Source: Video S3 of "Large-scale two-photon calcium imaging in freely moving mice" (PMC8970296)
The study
The authors build a light head-mounted two-photon microscope (MINI2P) and test it in visual cortex, entorhinal cortex and hippocampus of freely moving mice.

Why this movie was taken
It illustrates imaging of neighbouring fields of view (FOVs) in the visual cortex of one male transgenic mouse foraging in an 80 cm open box, viewed through a glass window. Excitatory neurons express GCaMP6s (grey; brighter when calcium rises). Part I tiles 25 FOVs (5 × 5), each about 500 µm wide, filmed in separate sessions over 11 days by swapping adapters that shift the microscope; together they span about 2.2 × 2.2 mm. Two planes were recorded, at −100 µm (Plane 1) and −140 µm. Each panel has a clock in seconds. The frame label says 10× speed, the caption 5×; a 5-frame running average is applied. No scale bar is visible in the supplied frames. Part II is a screen recording of custom software that aligns FOVs with a wide-field image and retinotopic map; coloured, user-drawn outlines carry visual-area names (V1, PM, AL, RL).

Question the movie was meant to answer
What do the image and calcium signal look like in each FOV, and how can FOVs be aligned and their cells assigned to visual areas?

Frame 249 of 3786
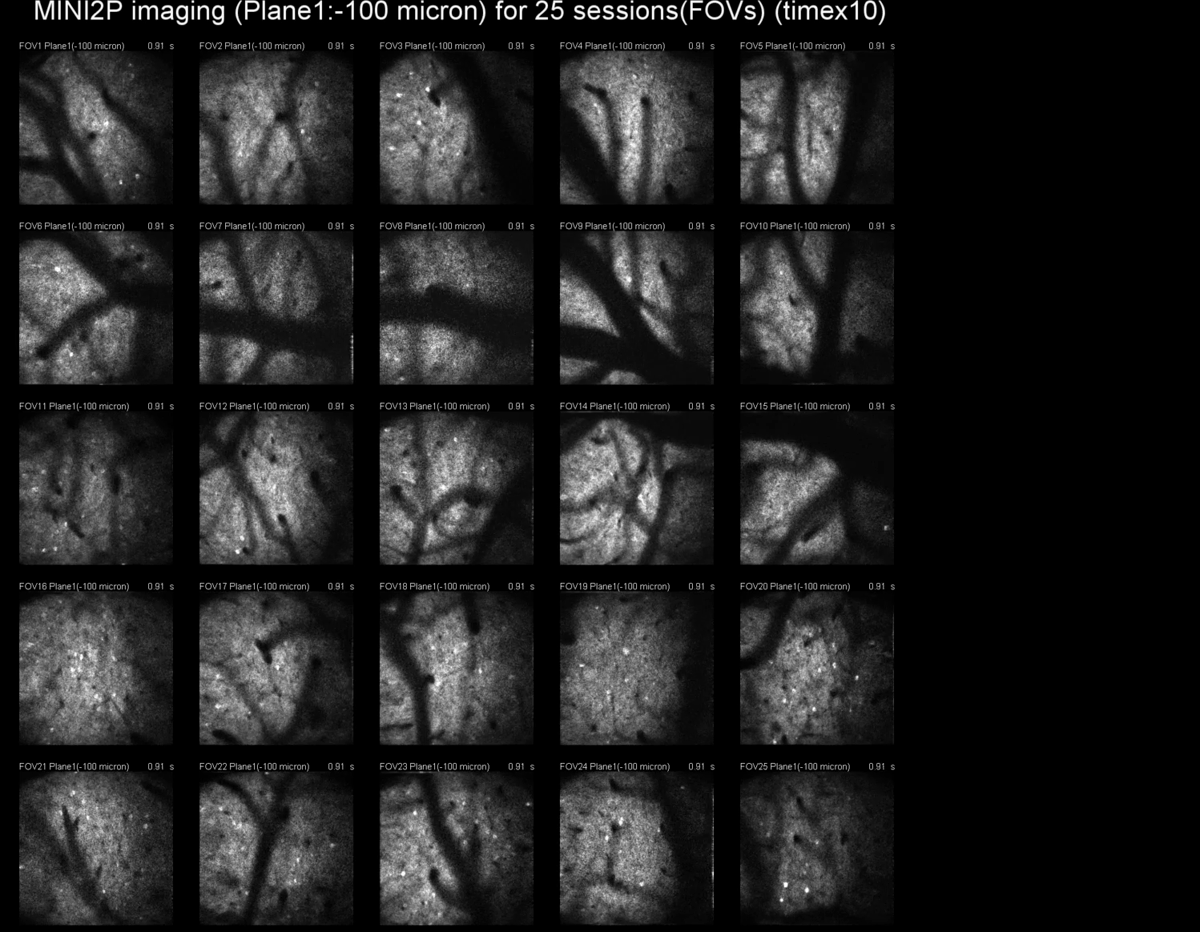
Excitatory neurons in superficial visual cortex are being filmed as the mouse forages. At −100 µm, probably near the layer 1/2 border, their somata lie within a dense felt of dendrites and axons. When a neuron fires, calcium enters through voltage-gated channels and binds GCaMP6s, which brightens; the sensor's slow decay, known from other work, stretches brief bursts to about a second or more. The experiment asks whether such activity can be followed across neighbouring patches and each cell assigned to a visual area.

At 0.91 s the population looks sparsely active: a few compact bright somata stand out in fields such as FOV16, FOV20 and FOV25, against diffuse neuropil fluorescence. Sparse firing is typical of upper-layer pyramidal cells, but one frame cannot separate a spiking cell from one with high resting fluorescence.

Blood vessels carry no sensor. Large surface vessels probably cast the broad dark branches crossing FOV8, FOV9 and FOV14, hiding neurons beneath them, while small dark spots are probably vessels diving into cortex. This vascular tree offers stable landmarks for alignment. Because the fields come from different sessions, matching clocks do not mean their neurons fired together.

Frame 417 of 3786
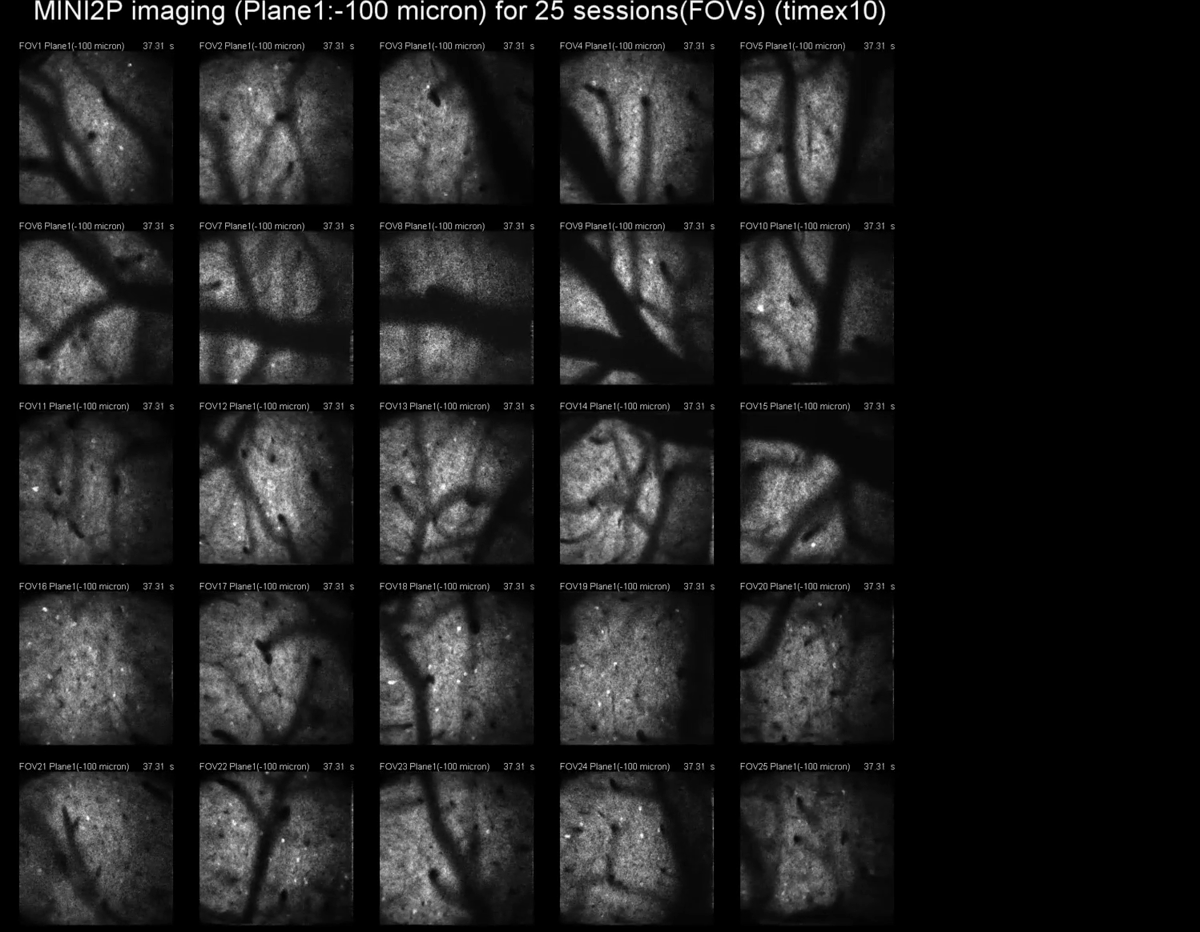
Different neurons take turns being active, so the sparse pattern is a changing set of cells. In FOV16 a central cluster of somata is bright at 0.91 s, other cells stand out at 13 s and again at 25 s with quieter moments near 19 and 31 s, and by 34–37 s two somata near one edge that had been dim light up. Several FOV13 somata are bright near 19 s and have dimmed by 25 s, while a cell in FOV15 comes on near 30 s and stays bright to the end.

This largely resolves the earlier ambiguity: high resting fluorescence would not come and go like this. The vessels stay in place and sharp, so a focus shift is an unlikely cause. Calcium probably enters during spike bursts, then pumps and exchangers clear it. Two basal cells of FOV25 behave differently: they stay bright for most of the first 30 s, one dipping near 16 s and the other near 19 s, and both have faded by about 36 s, which suggests sustained or closely repeated firing. Visual input, running or turning could drive these bursts, but no behaviour is shown here to tell which.

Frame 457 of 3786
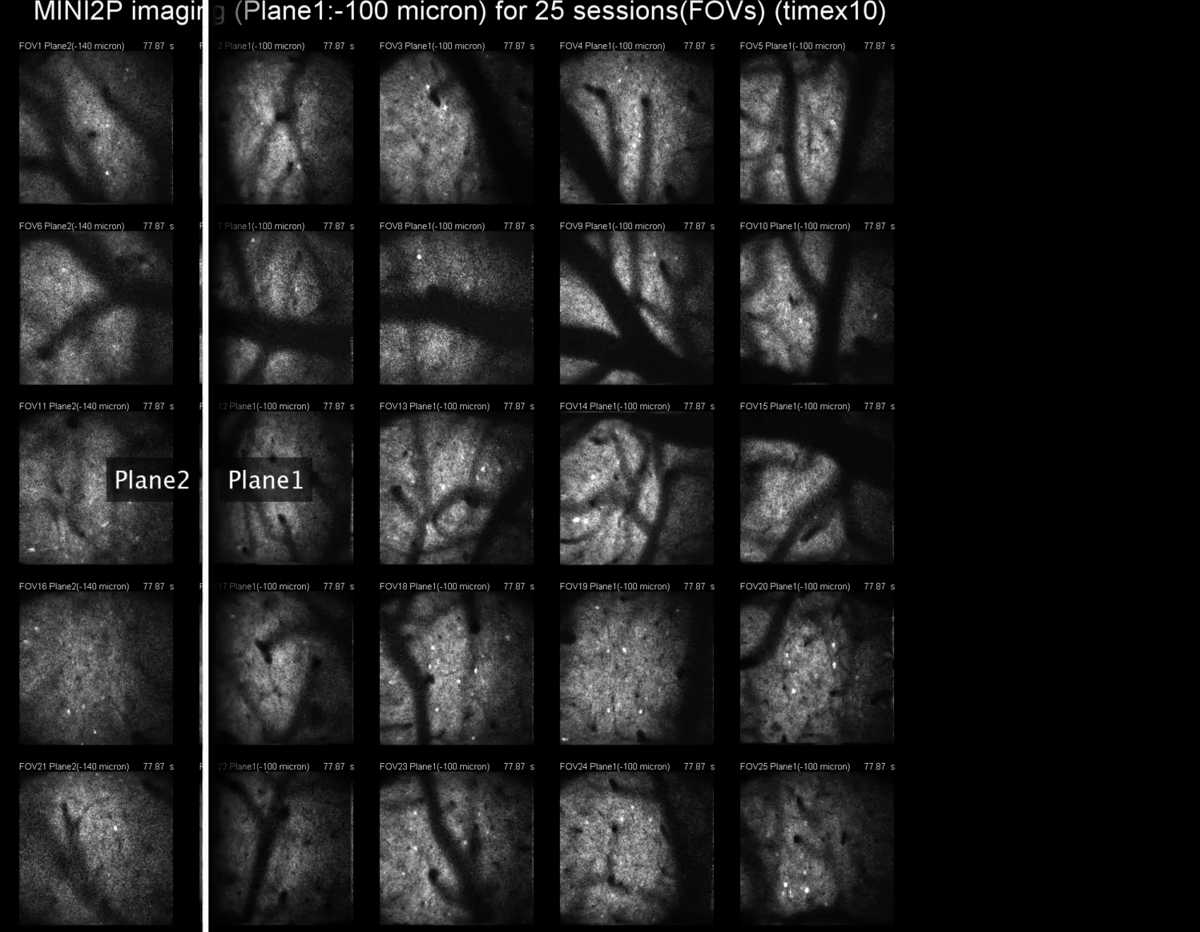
A second, deeper set of excitatory neurons comes into view as the display sweeps from −100 to −140 µm, so far across FOV1, 6, 11, 16 and 21. The clock jumps from about 39 s to 77.87 s, then stops, so nothing during the sweep reports firing; the darkening ahead of the divider is a display fade, not calcium loss.

Before the stop, activity had passed to other cells: several somata in FOV14 and FOV20 are now bright, FOV25's basal group is bright again, and FOV15's bright cell has dimmed.

The planes are 40 µm apart, more than a soma's width, so they should sample largely different cells, probably in upper layer 2/3. A bright soma in FOV6 at −100 µm has no counterpart at −140 µm. The large vessel shadows match, as expected if surface vessels block light to both depths. Their edges look softer in the deeper plane, probably because the surface vessels lie farther out of focus and more tissue scatters the light. The deeper fields are only slightly grainier, and grain varies as much between moments within one plane, so it says little about depth.

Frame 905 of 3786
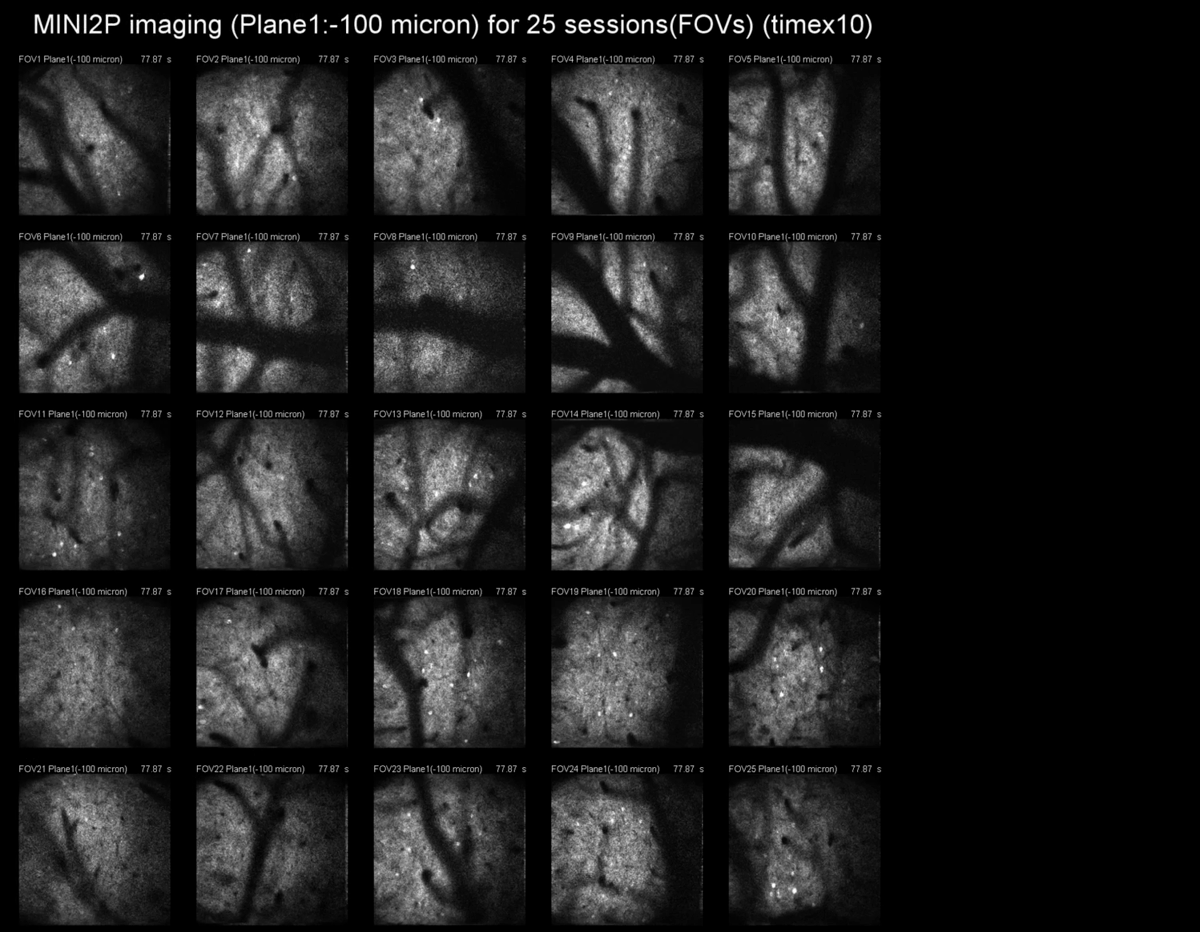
Neurons at −140 µm also take turns firing, so the sparse, changing activity seen at −100 µm extends to the deeper cells. In FOV12 a central soma is bright near 122–125 s, dims, and brightens again near 131–134 s as several neighbours join it; other FOV12 cells are bright at about 139 s, and the field is quiet by 140.40 s. At that time FOV13 has more bright somata than at 123.63 s. The vessel shadows hold still, so GCaMP6s is probably reporting calcium entry and clearance rather than a focus shift.

The display then returns to −100 µm and 77.87 s, so the restored bright cells in FOV14 and FOV25 are a replayed moment and not renewed firing. At that same time, FOV14's basal cluster is bright at −100 µm but has no match at −140 µm. Its absence supports the two planes sampling largely different somata, which would add cells under the same patch of cortex.

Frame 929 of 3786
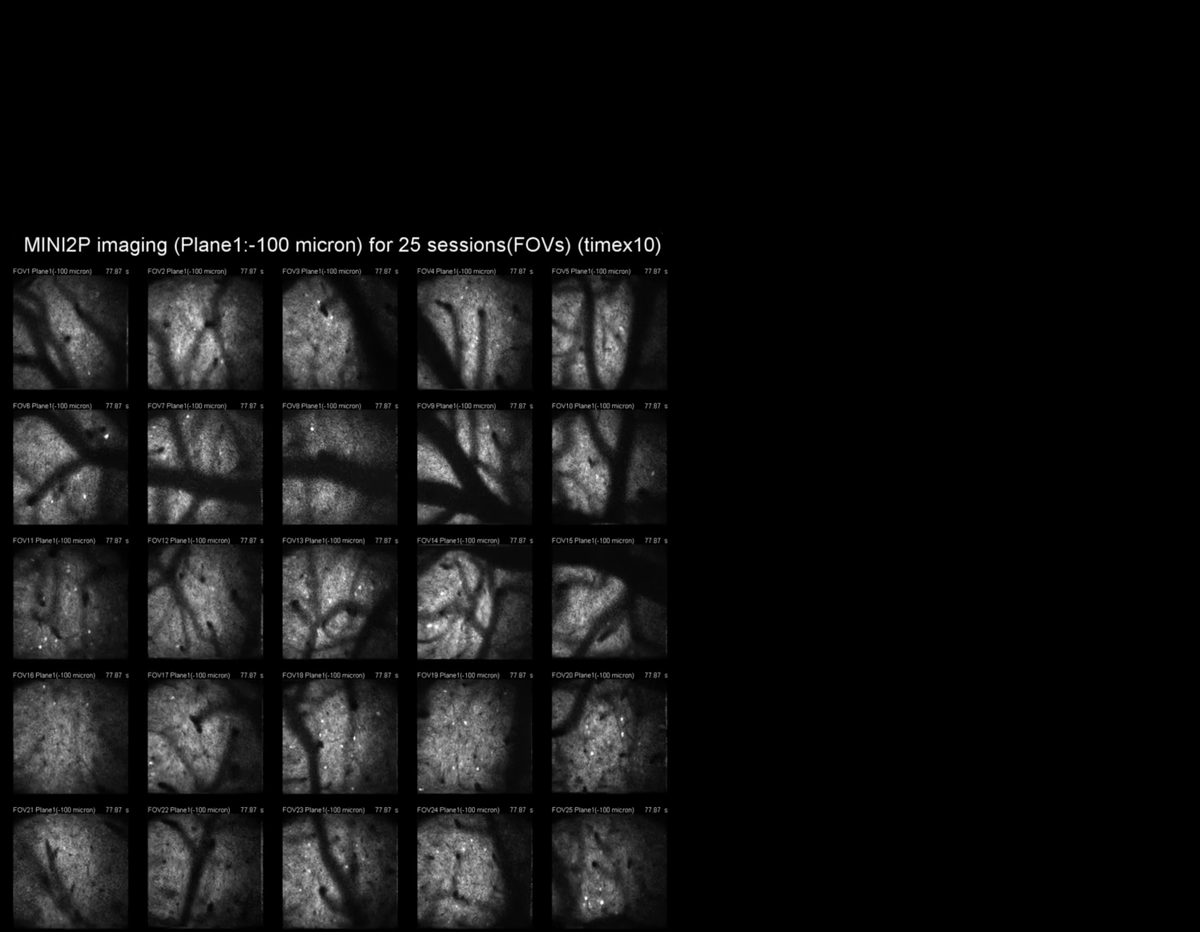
The neurons' activity does not advance here: every clock stays at 77.87 s and the same somata stay bright in FOV18, FOV20 and FOV25 while the display shrinks. The mosaic is probably being made smaller to leave room for another view, so nothing in this interval reports firing or calcium clearance.

The held moment does show how the cortical patches relate. A thick vessel shadow leaves the fork in FOV6, crosses FOV7 and FOV8, and meets a broad branch in FOV9. Another dark band runs along the upper edge of FOV14 into FOV15, and is probably part of the same surface trunk. Because these fields were filmed in separate sessions, such continuity suggests that the large vessels kept a stable layout over the 11 days, which is what alignment by vessels needs. Shadow shape alone cannot tell whether the trunk is an artery or a vein.

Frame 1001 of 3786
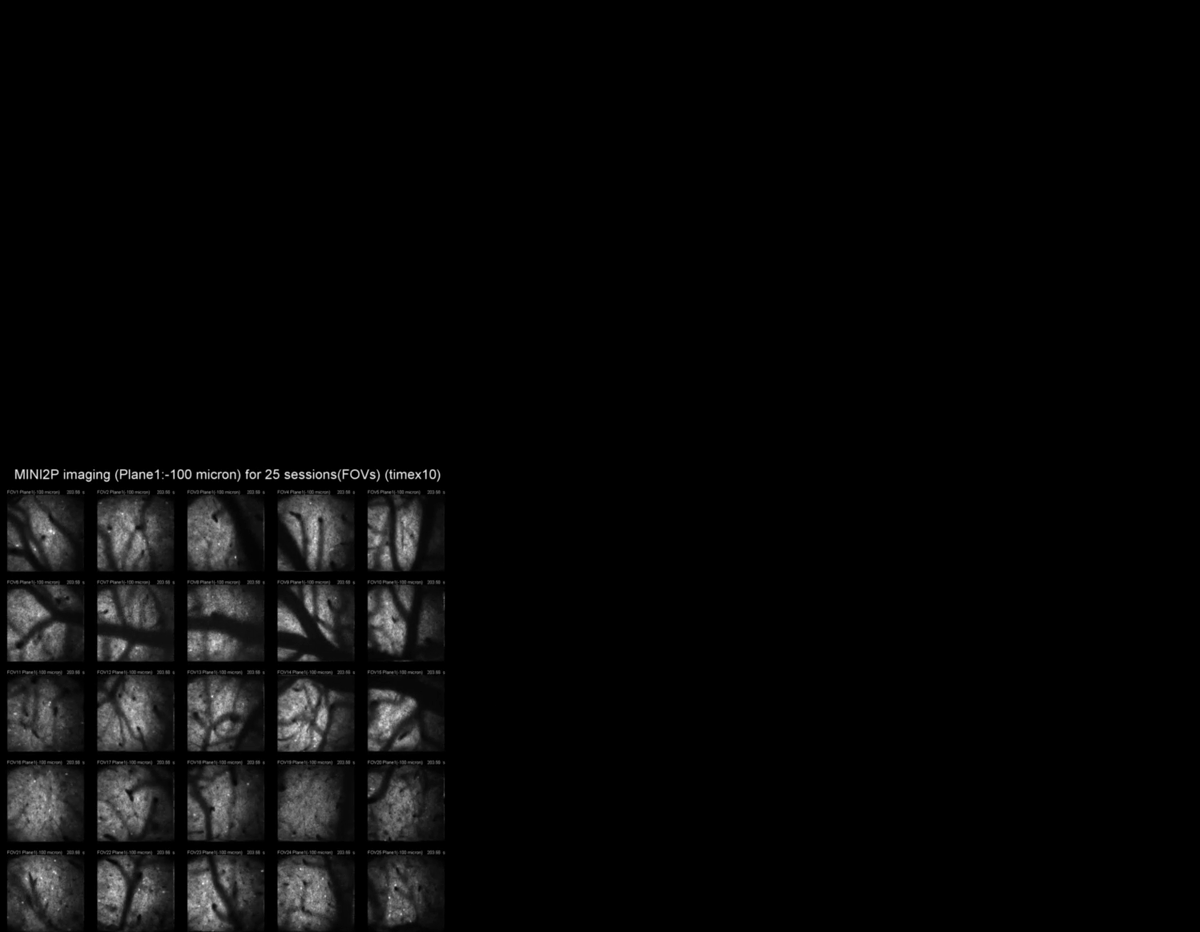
The neurons are shown active again, and a different set is now bright: the clock leaves 77.87 s, jumps more than 100 s, then runs on to just over 200 s. The bright soma beside the vessel fork in FOV6 is now dim, as are most of the many bright cells in FOV20. A soma in FOV1 and one low in FOV3 now stand out. The shrinking display could hide faint cells, but the FOV6 soma was still plain at nearly this size, so its dimming probably reflects calcium clearance after firing stopped.

The jump hides when each cell changed, so these are two snapshots of a shifting population rather than a tracked rise or decay. FOV6's cell could have fired many times in between.

The vessel shadows keep their pattern across the gap. That argues against a large drift of the cortex under the microscope within each session, and supports reading the turnover as neural activity.

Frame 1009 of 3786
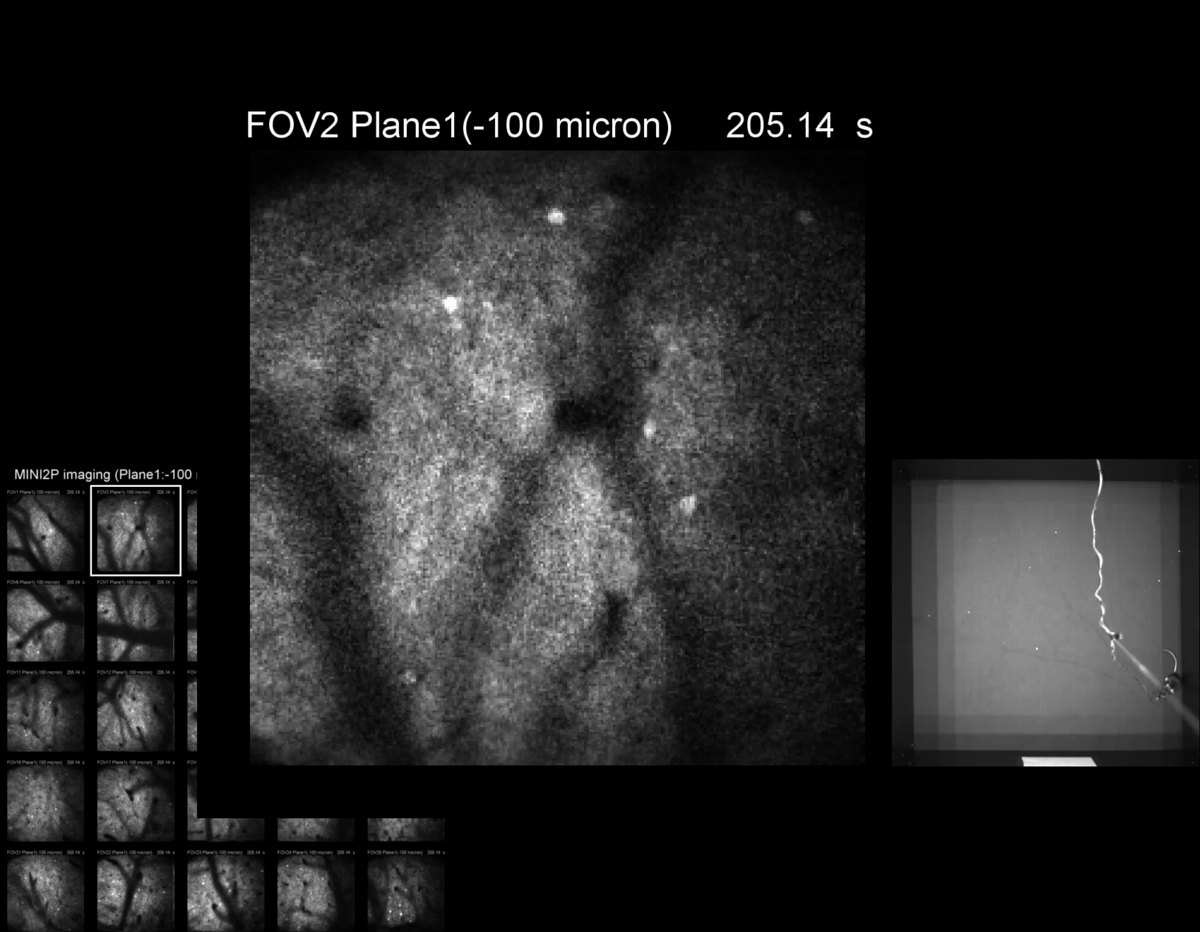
In FOV2 only a handful of excitatory neurons are strongly fluorescent at 205.14 s: two high in the field and two beside the central vessel, with a few fainter ones. Given the roughly 500 µm field, the bright bodies are about 10–15 µm across, as expected for cortical somata. The cells that can be followed hold their brightness over the last fraction of a second, too short to separate slow GCaMP6s decay from continued firing or high resting fluorescence.

The blurred dark bands converge on a compact dark spot among the neuropil. Surface vessels above the focal plane probably cast the bands, and the spot is probably where one of them dives through this plane.

The open box now appears beside the neurons, with what seems to be the tethered mouse near a wall. This begins to fill the behavioural gap noted earlier, but one position cannot link firing to running, turning or vision.

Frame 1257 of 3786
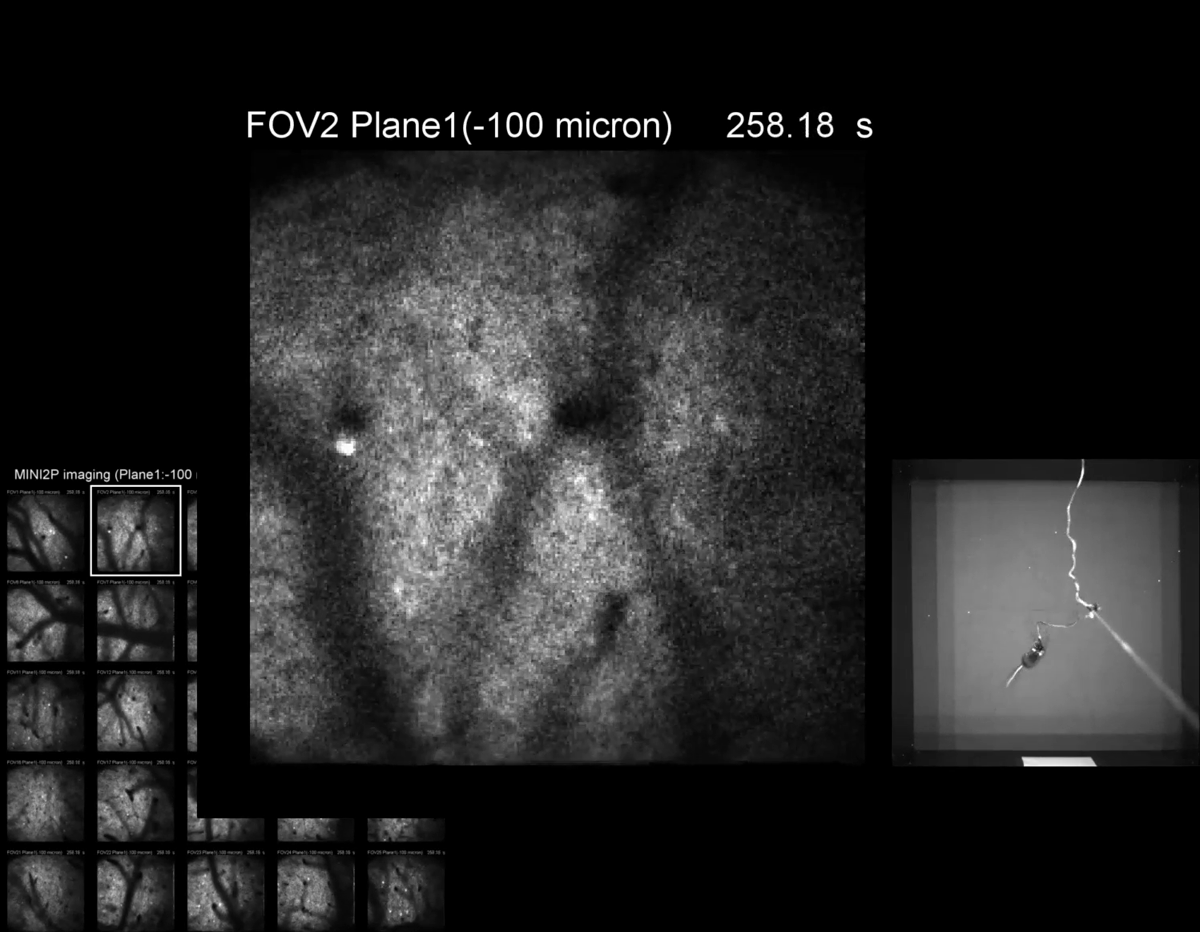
The FOV2 neurons fire in brief, staggered bouts as the mouse moves around the box. The somata bright at 205 s have all dimmed by 214 s, which settles the last note's doubt: they were calcium transients rather than high resting fluorescence. A soma beside the central vessel then stays bright from about 216 to 223 s, joined by its neighbour near 221 s, and by 258 s a new soma next to the small vessel is the brightest.

One cell on the far side of the central vessel is recruited again and again: after its early bouts it goes dark, then returns near 221, 231, 237, 242 and 249 s before fading. At 232 s it looks like a ring, as expected when GCaMP6s fills the cytoplasm but is excluded from the nucleus.

The mouse goes from the wall to mid-box and across to the other side, where it lingers, then turns back. The vessel pattern does not shift, so brain motion is an unlikely cause. Neurons are active while the mouse is at the first wall. On the far side they are busy at about 232–242 s and almost silent near 246–248 s with the mouse still there, so box position alone does not explain the firing. Vision, running or arousal could.

